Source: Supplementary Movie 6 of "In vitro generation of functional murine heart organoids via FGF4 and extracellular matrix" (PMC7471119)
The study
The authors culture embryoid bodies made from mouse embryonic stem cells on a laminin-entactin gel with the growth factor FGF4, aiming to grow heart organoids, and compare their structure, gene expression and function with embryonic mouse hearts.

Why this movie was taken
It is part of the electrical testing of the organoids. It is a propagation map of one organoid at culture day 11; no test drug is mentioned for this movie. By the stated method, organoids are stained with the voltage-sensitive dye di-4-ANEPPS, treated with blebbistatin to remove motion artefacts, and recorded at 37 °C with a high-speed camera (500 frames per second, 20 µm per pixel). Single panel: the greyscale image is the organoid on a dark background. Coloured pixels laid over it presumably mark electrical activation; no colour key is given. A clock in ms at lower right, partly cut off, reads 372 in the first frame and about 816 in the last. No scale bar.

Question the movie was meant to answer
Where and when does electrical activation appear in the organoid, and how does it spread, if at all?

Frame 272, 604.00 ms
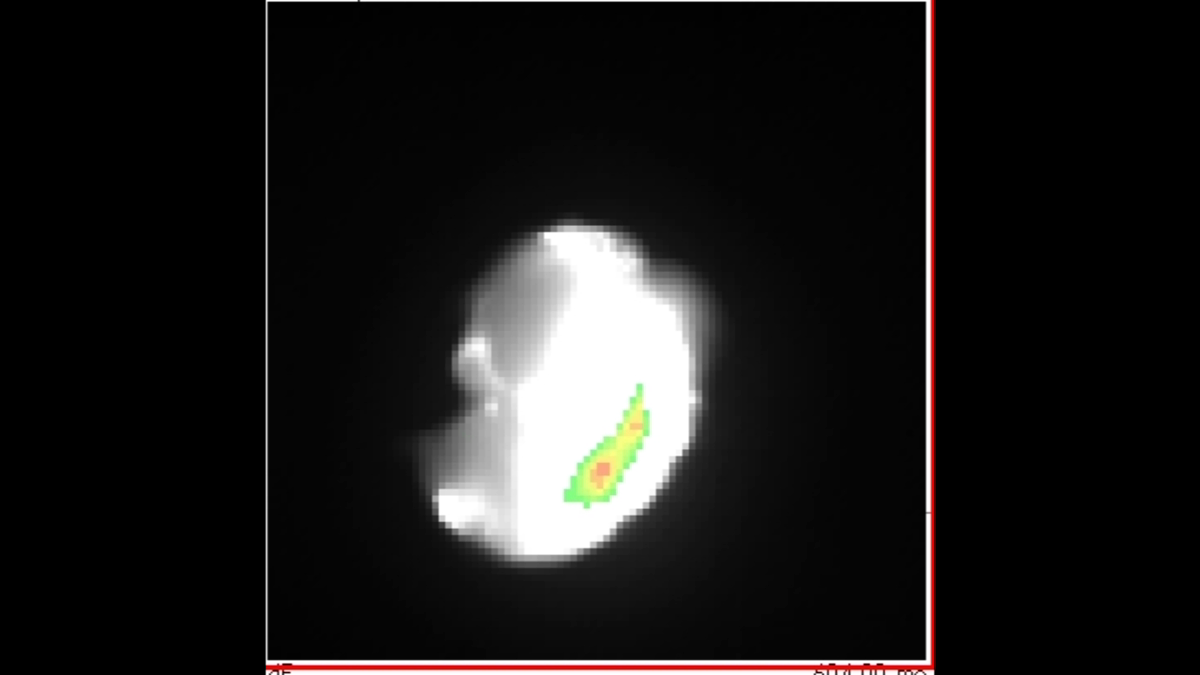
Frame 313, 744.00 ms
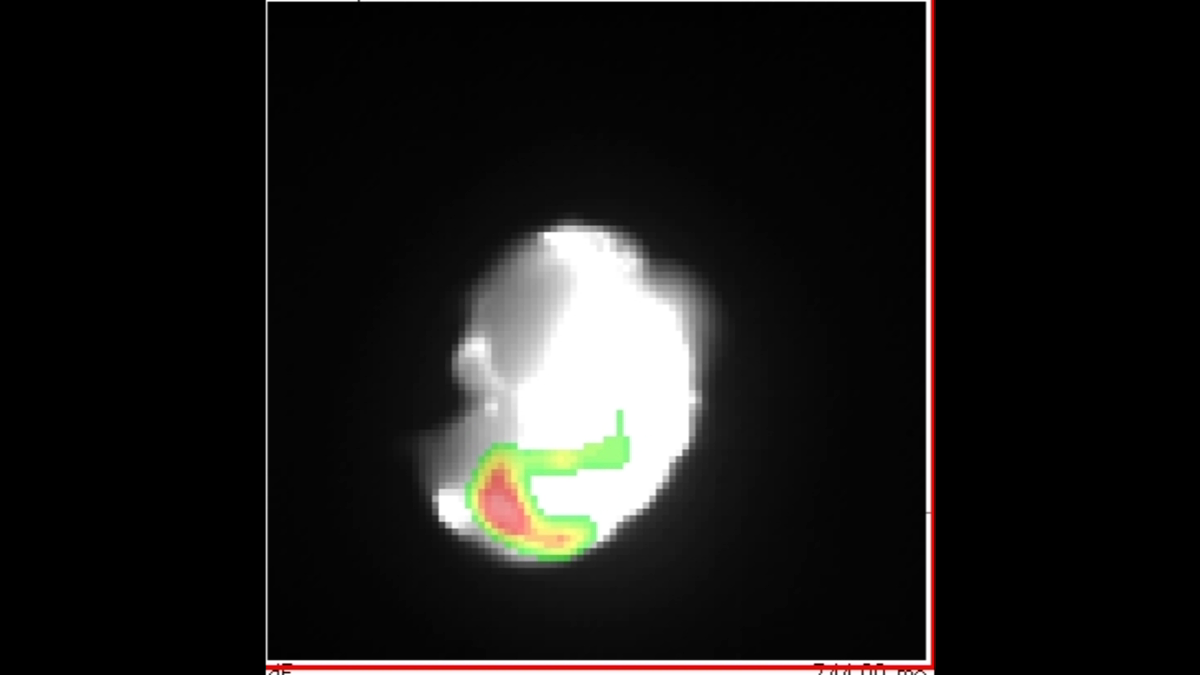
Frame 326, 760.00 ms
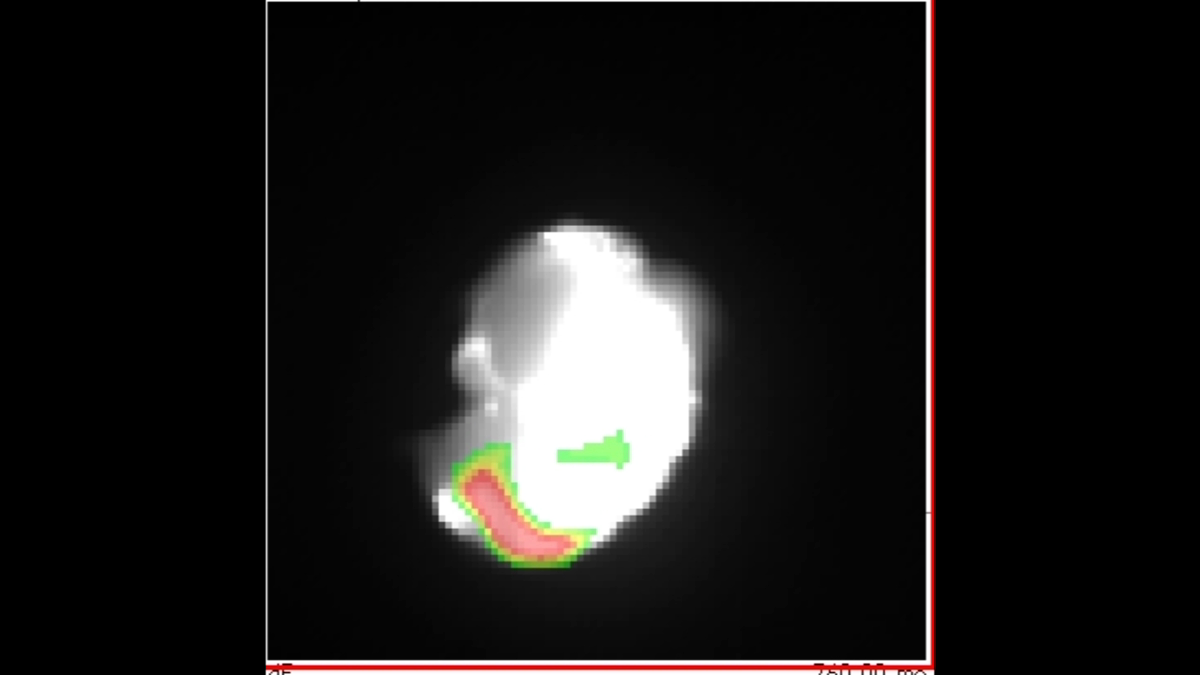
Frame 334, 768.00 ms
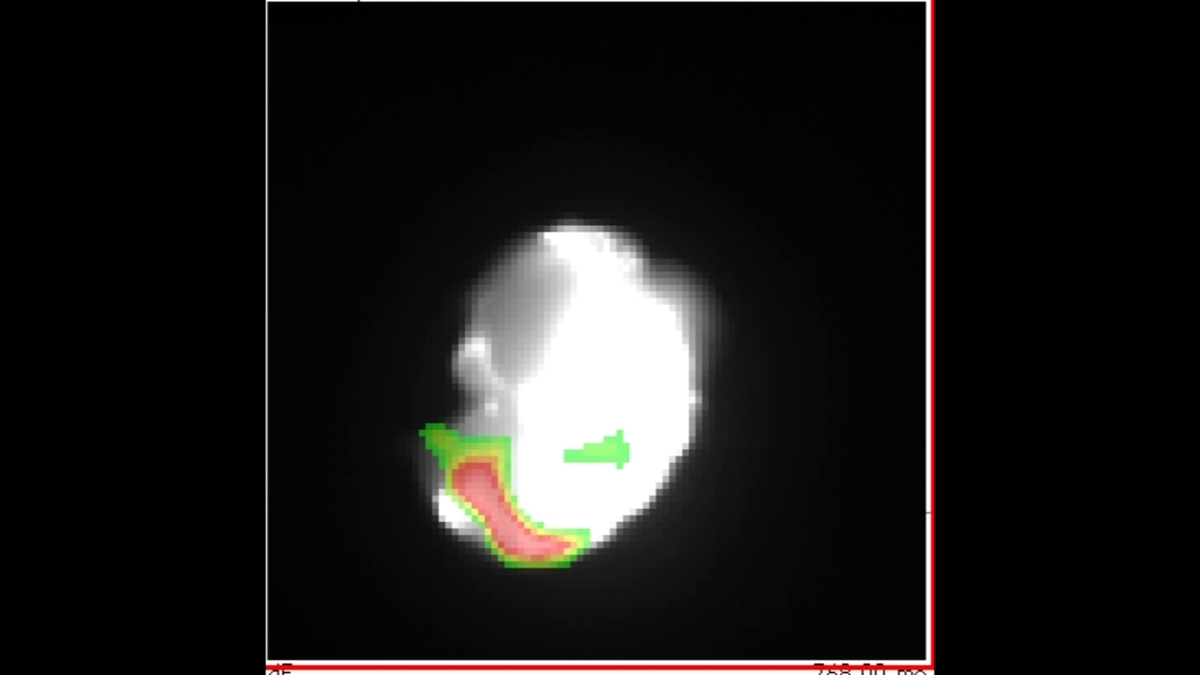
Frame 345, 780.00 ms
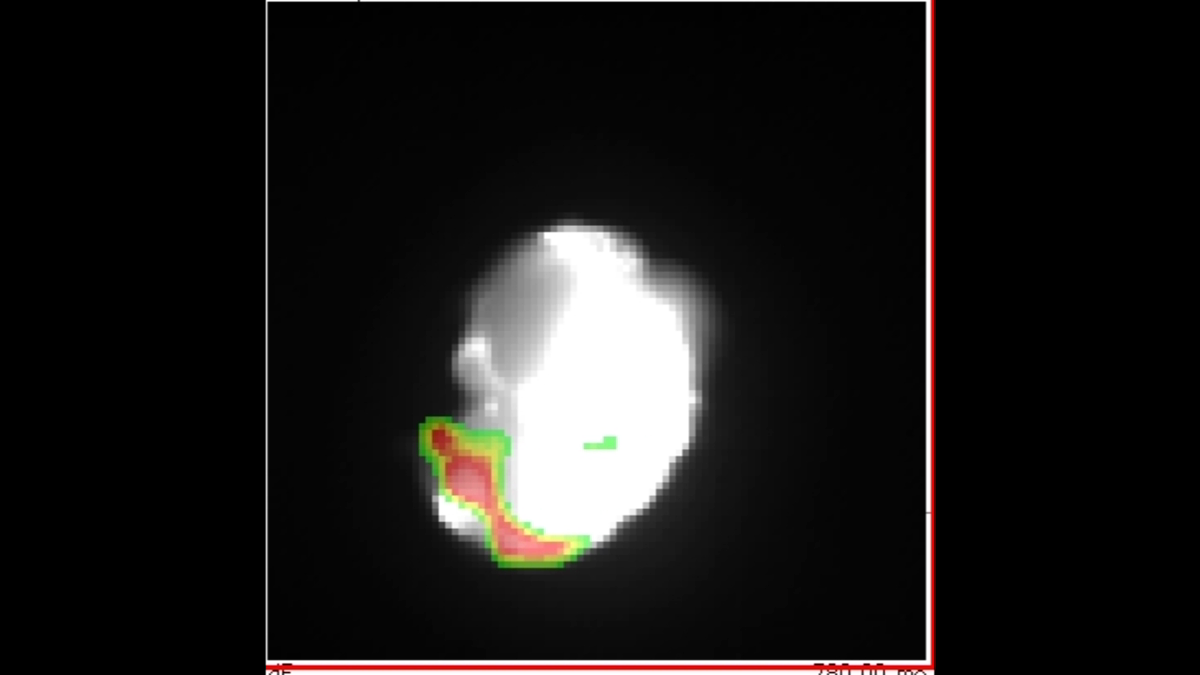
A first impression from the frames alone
A travelling front in the third event moves far more slowly than ordinary cardiac conduction. Seen: activation advances one way at roughly 2 to 10 mm/s while tissue at its origin clears, unlike the mostly local cap and shoulder events. Established: stable cardiac propagation is estimated to need about 50 mm/s, and rabbit atrioventricular node conducts at about 60–100 mm/s (PMC10154624, as cited in the notes). Strongly uncoupled tissue propagates discontinuously (PMC4201087). Inference: groups may fire in turn across sparse gap junctions, giving an average speed with no continuous wave. A deep wave projected onto the surface, or thresholded and smoothed signals, could also create an apparent front.

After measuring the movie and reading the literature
Slow electrical front crosses one heart organoid
In one beat of one lab-grown mouse heart organoid, the last region to fire is crossed by a displayed electrical front at roughly 4–7 mm per second, slow for an adult heart but close to the slowest speeds reported for embryonic hearts, and already drawn (without a speed) in the paper's own map.

What is missing comes first. The claim needs raw upstroke times, repeat beats and a depth-resolved path. None is available, so the cause of the slow spread is untested. What follows rests on 1 of 3 events in one beat of one organoid.

The last region to fire, called ventricle-like by the authors, is crossed by a one-way front. I decoded the overlay on the native 20 µm grid and rebuilt the 2 ms clock. From about 678 to 766 ms the edge moves 0.59 mm, or 6.7 mm/s on a hand-picked line. Local fits give medians of 4.3 to 4.9 mm/s at four colour levels, mostly between 2 and 13 mm/s. The reader's 2–10 mm/s is broadly right.

Two checks favour real spread. Pixels that turn on later also turn off later (+0.60 to +0.87), while in cap and shoulder they tend to turn off earlier (-0.17 to -0.68). And at the one ventricle-like site with a published trace, the overlay begins near the half-rise of the action potential, about 713 ms.

Several results cut the other way. The middle of the path runs faster at higher levels (5.6 against 8.7 mm/s), and high levels cover only part of it. The overlay near that site vanishes while the trace is still near its peak; the trace ends near 934 ms. So the clearing is not recovery, the display is processed in an unknown way, and the correlation test is not proof. The weak spot before 676 ms hardly moves. Movie 7, another organoid, shows no such band before drug.

The 50 mm/s yardstick comes from a discussion of rabbit atrioventricular node. The nearest paper opened, PMC5715694, gives 5–13 mm/s for embryonic chick outflow tract and 9 mm/s upward for early ventricle. Fig. 10d of the source shows another organoid at roughly 13 mm/s by my reading. Other organoids and stem-cell sheets run at 25–120 mm/s. So this front lies around the bottom of the embryonic range; it need not be beyond it.

Immature slow conduction is the likeliest cause. Step-by-step firing across sparse junctions, a folded deep path, or display filtering remain open. The paper draws the spread in Fig. 10a without a speed, and in peer review the authors called velocity difficult to measure. What is new is one rough number.

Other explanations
1. Discontinuous firing of groups across sparse gap junctions (reader's reading): about 15%. For: uncoupling can give very slow, discontinuous propagation (PMC4201087). Against: isochrones look smooth, with no steps at 20 µm/pixel, though blur could hide steps. Untested: the paper stains Cx43, Cx40 and Cx45 in organoids generally, not this one.

2. Tortuous or deep strand projected onto the surface: about 15%. For: optical signals average a volume, which slurs upstrokes (PMC6798176), and in another organoid type 2D maps gave about half the 3D speed (PMC11838751). Against: a planar deep front meeting the surface obliquely looks faster, not slower (inference); getting from 50 to 5 mm/s would need about tenfold extra length. Untested: no depth information.

3. Threshold or filter artefact on a near-simultaneous signal: about 12%. For: the overlay does not simply threshold the plotted trace, and speed in the middle of the path depends on level. A filter could shape the offset as well as the onset, so the correlation test is not proof. Against: positive correlation here but negative in cap and shoulder under the same display, and onset meets trace half-upstroke at one site.

4. Independent foci firing in sequence: about 3%. Against: smooth gradient.

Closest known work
NEAREST: PMC5715694 (opened at passages): embryonic chick heart, electrodes; ventricle 0.9–20 cm/s over days 2–7, outflow tract 0.5–1.3 cm/s, slow AV junction. Same: slow conduction of primitive-type heart muscle. Left as new: only a rough number (about 4–7 mm/s) for the ventricle-like part of one mouse organoid.
PMC11838751 (opened at passages): cardiac organoids, 2.5–2.9 cm/s by 2D maps, about 5 cm/s in 3D. Differs: several times faster.
PMC5339708 (opened at passages): human ES-derived monolayers, 35 mm/s at day 18 rising to 120 mm/s. Differs: faster, flat.
PMC10154624 (opened at passages): rabbit AV node; 12.5 mm/s average if continuous, 20–50 mm/s in the entry zone, 50 mm/s estimated limit. Supports the reader's 50 mm/s quotation; the 60–100 mm/s AV-node value was not seen in the passages I read.
PMC4201087 (opened at passages): review of discontinuous propagation; mechanism only.
PMC6798176 (opened at passages): optical upstroke slope tracks conduction velocity in mouse heart.
Title only: PMC11035500.

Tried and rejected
Simultaneous graded signal seen through a threshold: made unlikely, not excluded, by the positive onset/offset correlation against negative in cap and shoulder. Front as only the late crest of the action potential: rejected at the one site with a trace, untested elsewhere. Clearing behind the front as recovery: rejected. Early spot at 602–676 ms as conduction: not accepted. Clock or pixel-scale error: rejected. Camera saturation: the main mass is white in the display, but the published trace there is clean. Could not be run: raw upstroke times, unsmoothed maps, repeat beats, connexin stain of this organoid. Movie 7's frame interval is not given, so no speed was computed from it.

